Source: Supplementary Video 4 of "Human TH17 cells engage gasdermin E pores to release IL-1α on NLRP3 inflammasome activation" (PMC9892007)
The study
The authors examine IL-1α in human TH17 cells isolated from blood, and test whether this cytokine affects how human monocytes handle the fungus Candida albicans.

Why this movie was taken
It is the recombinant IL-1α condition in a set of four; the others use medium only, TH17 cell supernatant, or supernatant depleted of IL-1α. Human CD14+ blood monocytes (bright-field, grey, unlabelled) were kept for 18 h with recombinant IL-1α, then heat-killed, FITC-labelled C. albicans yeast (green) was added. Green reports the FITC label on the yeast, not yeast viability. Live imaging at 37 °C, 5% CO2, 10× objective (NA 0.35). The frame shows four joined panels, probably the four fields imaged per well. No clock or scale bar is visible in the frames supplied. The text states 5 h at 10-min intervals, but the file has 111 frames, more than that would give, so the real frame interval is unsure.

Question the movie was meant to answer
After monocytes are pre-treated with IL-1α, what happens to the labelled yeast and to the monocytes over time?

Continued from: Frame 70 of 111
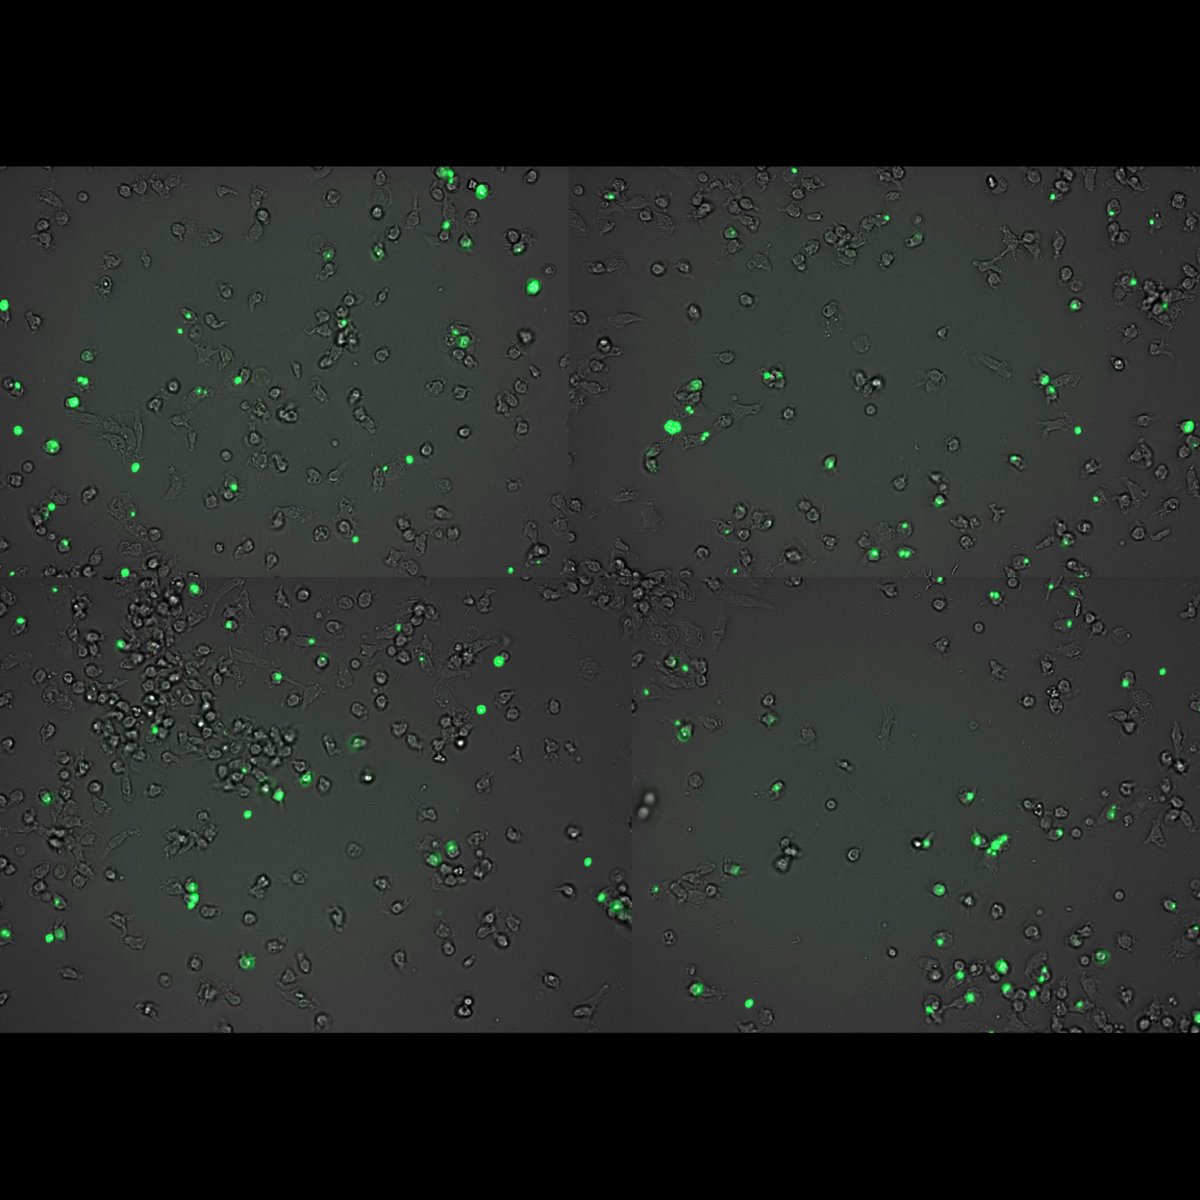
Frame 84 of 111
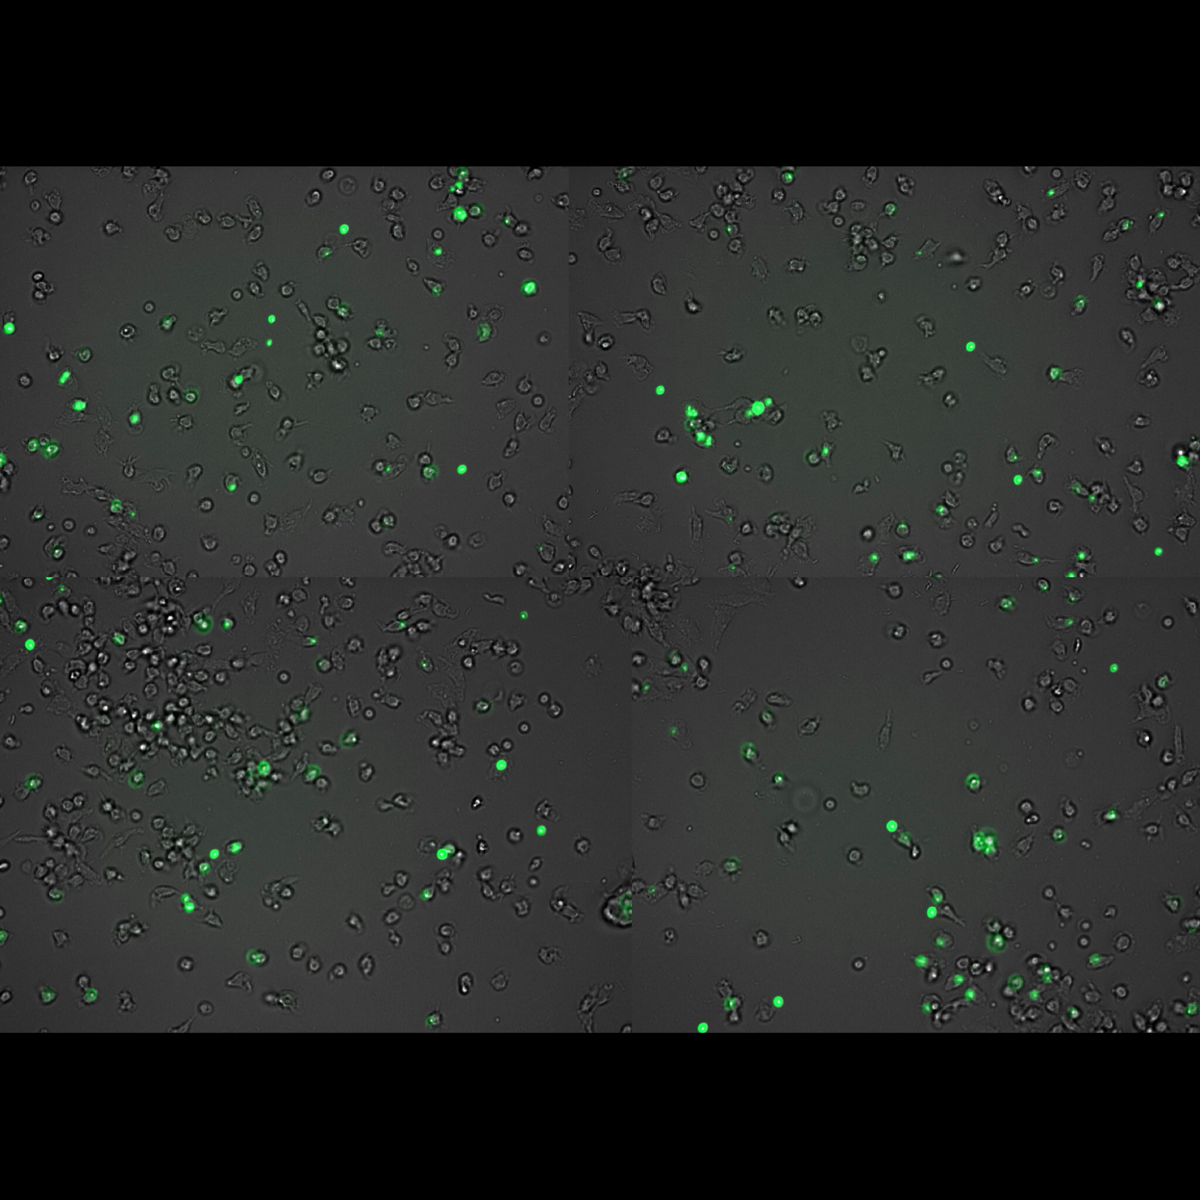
Monocytes are now dividing up prey. Around the large clump that had been drifting in open space, cells from several sides closed in by frames 71–74 and packed tightly against it. From frame 76 it came apart into small clusters and singles held by separate cells. This supports several phagocytes pulling at or sharing it, although loose packing could still contribute. Two more large bright yeast or clumps landed beside this group near frame 78, and stretched monocytes lay against both within a few frames.

In the sparse field, the tight yeast-bearing cluster opened and then drew together again, so its adhesion is reversible. Its FITC is now mottled across the cell bodies, and several other monocytes show a weak haze around a brighter spot. In the cell that took the lone yeast, haze appeared at frame 78 while total FITC rose rather than fell. Haze therefore more likely reflects rounded cells holding yeast out of focus, or label spreading over the cell, than deeper acidification. New yeast landing outside cells remain sharp, so the haze is not a loss of focus over the whole field.

Some contacts still fail: a fresh yeast was touched by a stretched monocyte that then left it, so feeding remains selective or contact-limited.

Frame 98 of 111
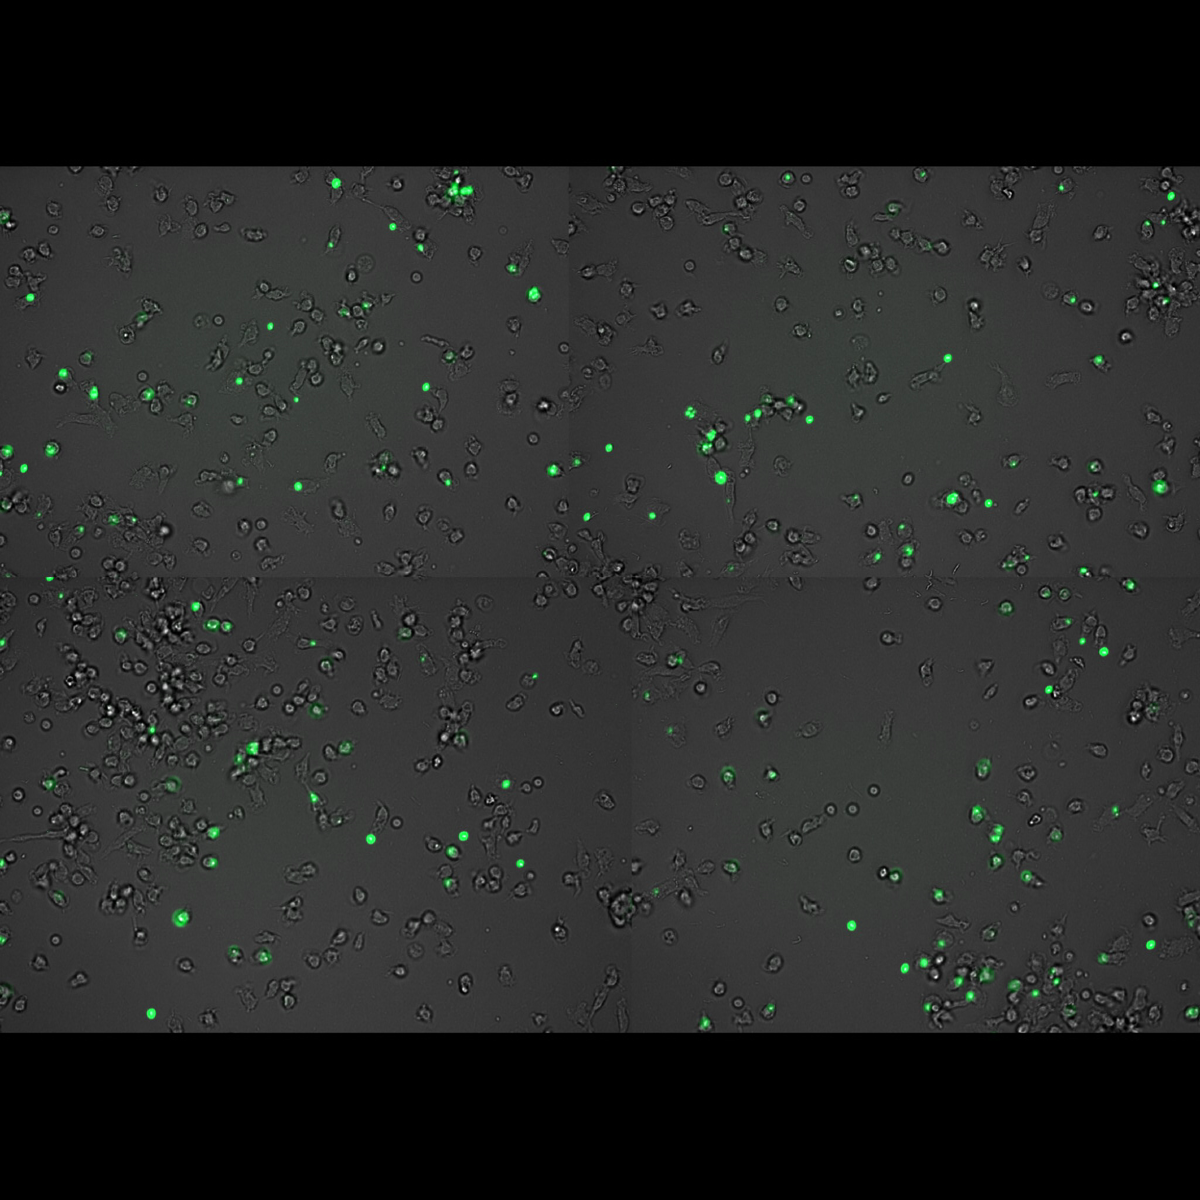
Monocytes are still sharing out and carrying prey, but their groupings do not last. In the sparse field, the tight yeast-bearing cluster has come apart into a loose string of separate cells, most still carrying FITC. Their adhesion was therefore temporary, and the cargo stayed with individual cells, as expected after engulfment or very firm binding. In the field with the broken-up clump, a second bright mass has resolved into small spots along a monocyte group, probably through pulling by several cells, or just loose packing.

At the edge of the dense group, a rounded monocyte with hazy FITC has stretched out, and its signal is now a compact spot near one end. That return to a spot is further evidence that haze follows cell shape, focus or movement of phagosomes, not a permanent loss of FITC.

Capture is incomplete. One clump on monocytes separated, leaving a bright yeast beside them, while new yeast keep drifting in and some large clumps stay bright.

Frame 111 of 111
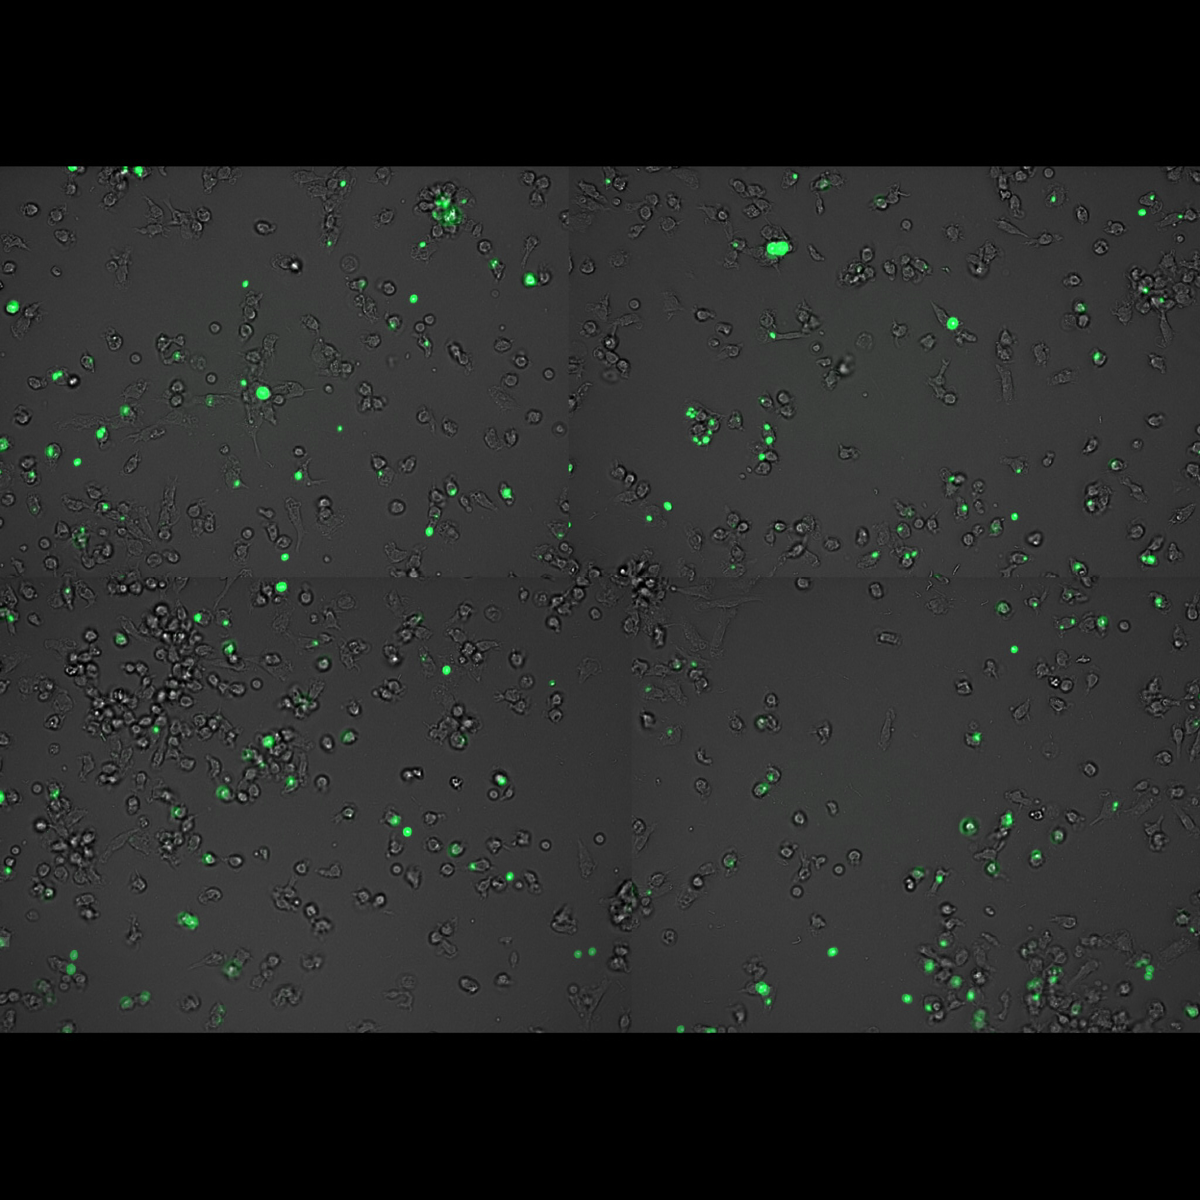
By the end, monocytes hold much of the yeast but have not cleared it, because prey keeps arriving. About 80% of yeast lie beside a cell, against about 50% expected by chance. A large bright clump settled in the sparse-prey space of one field, and within a few frames stretched monocytes lay around it with processes radiating outward. Cells were already nearby, so chance crawling competes with short-range attraction.

In the same field, the monocytes around an older bright clump have packed into a rosette, and its FITC is now broken up among the cell bodies. That fits several phagocytes sharing prey, probably with engulfment, though loose packing or defocus could contribute. In the sparse field, one group of cells keeps its yeast as distinct spots, while in another field a large arriving clump remains bright with few cells near it.

Crowding alone does not set how much prey a group holds. The dense group at the edge of the sparse field carries yeast at about three times the average density, as it lay where passing yeast collected, whereas the larger aggregate in another field has few in its interior. Overall, IL-1α-treated monocytes bind, carry and probably ingest yeast; whether IL-1α enhanced this requires the matched controls.

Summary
IL-1α-treated monocytes met non-growing yeast delivered mainly by medium flow and sinking. The frame interval is uncertain, so times are frame numbers. In frames 1–9, yeast in focus nearly doubled, most drifted past rounded or clustered monocytes, and yeast lay beside cells no more often than chance; Dectin-1, the main non-opsonic uptake receptor in other work (PMC2583056), probably mediated the contacts that held. Capture then rose steeply: the share of yeast beside a cell went from 46% at frame 12 to 75% at 28 and 85–89% at 56–70, against about 45% by chance. Two yeast followed individually each lost 40–47% of their FITC in one frame as a monocyte took them, then held steady, probably engulfment with fast acidification. In frames 70–111, monocytes converged on some prey and large clumps became small spots among cells, suggesting sharing, while new yeast kept landing. The rosettes of frame 1 loosened by about frame 23. At frame 111, about 80% of yeast lay beside cells, but free yeast and bright clumps remained.

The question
After IL-1α pre-treatment, monocytes progressively bind, carry and probably ingest labelled yeast, stay motile and remodel their aggregates. The abrupt FITC drops at frames 13–14 and 60–61 are the best evidence for uptake, although this resolution cannot exclude masking by the cell. Patchy or hazy FITC is not good evidence for acidification, because total signal did not fall when it appeared. Bleaching cannot explain the steps: a free yeast kept its signal from frame 42 to 60, and in the depleted-supernatant movie fixed free yeast lost only about 5–15% in 28 frames. Continued supply prevents measuring clearance, and killing cannot be tested.

The companion movies point the same way as an IL-1α effect. At frame 56, 47% of yeast lay beside cells in medium alone (chance 46%), 26% with IL-1α-depleted supernatant (chance 20%), 63% with full TH17 supernatant (chance 39%) and 85% here (chance 45%). Bright yeast also accumulated past 200 in medium alone but fell below 100 here. These are single movies with different starting cell densities and perhaps yeast supply, so they support but do not prove that IL-1α enhanced capture.

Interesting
1. Rosettes, many without yeast, held about 45% of monocyte area at frame 1 and 31% at frame 23. Full TH17 supernatant began similarly (41%) and also loosened, while medium (15%) and depleted supernatant (21%) had fewer. IL-1α may promote cell–cell adhesion during the pre-culture, but these wells also held more cells. The loosening is clear; its cause is not. Match cell density, add wells without yeast, and block IL-1R1 or integrins.

2. Monocytes on several sides stretched toward a drifting clump (frames 69–74), packed around it, and separate spots then appeared among them (76–84); similar gatherings formed around other prey. Phagocytes may recruit neighbours and divide prey too large for one cell. I am fairly confident of the convergence, less so of active sharing, since clumps are loosely packed. Track cells against prey position, block chemokine or leukotriene receptors, and compare clumps without monocytes.

3. A yeast that a monocyte touched and left at frames 51–56 was taken at frames 59–61, probably by the same cell, while other touched yeast stayed outside. Capture may need repeated or longer contact, or a receptor threshold. I am fairly sure the first contact failed, but not why. Image Dectin-1 and β-glucan labels, block Dectin-1, and combine a pH-stable dye with a stain for external yeast to score uptake.

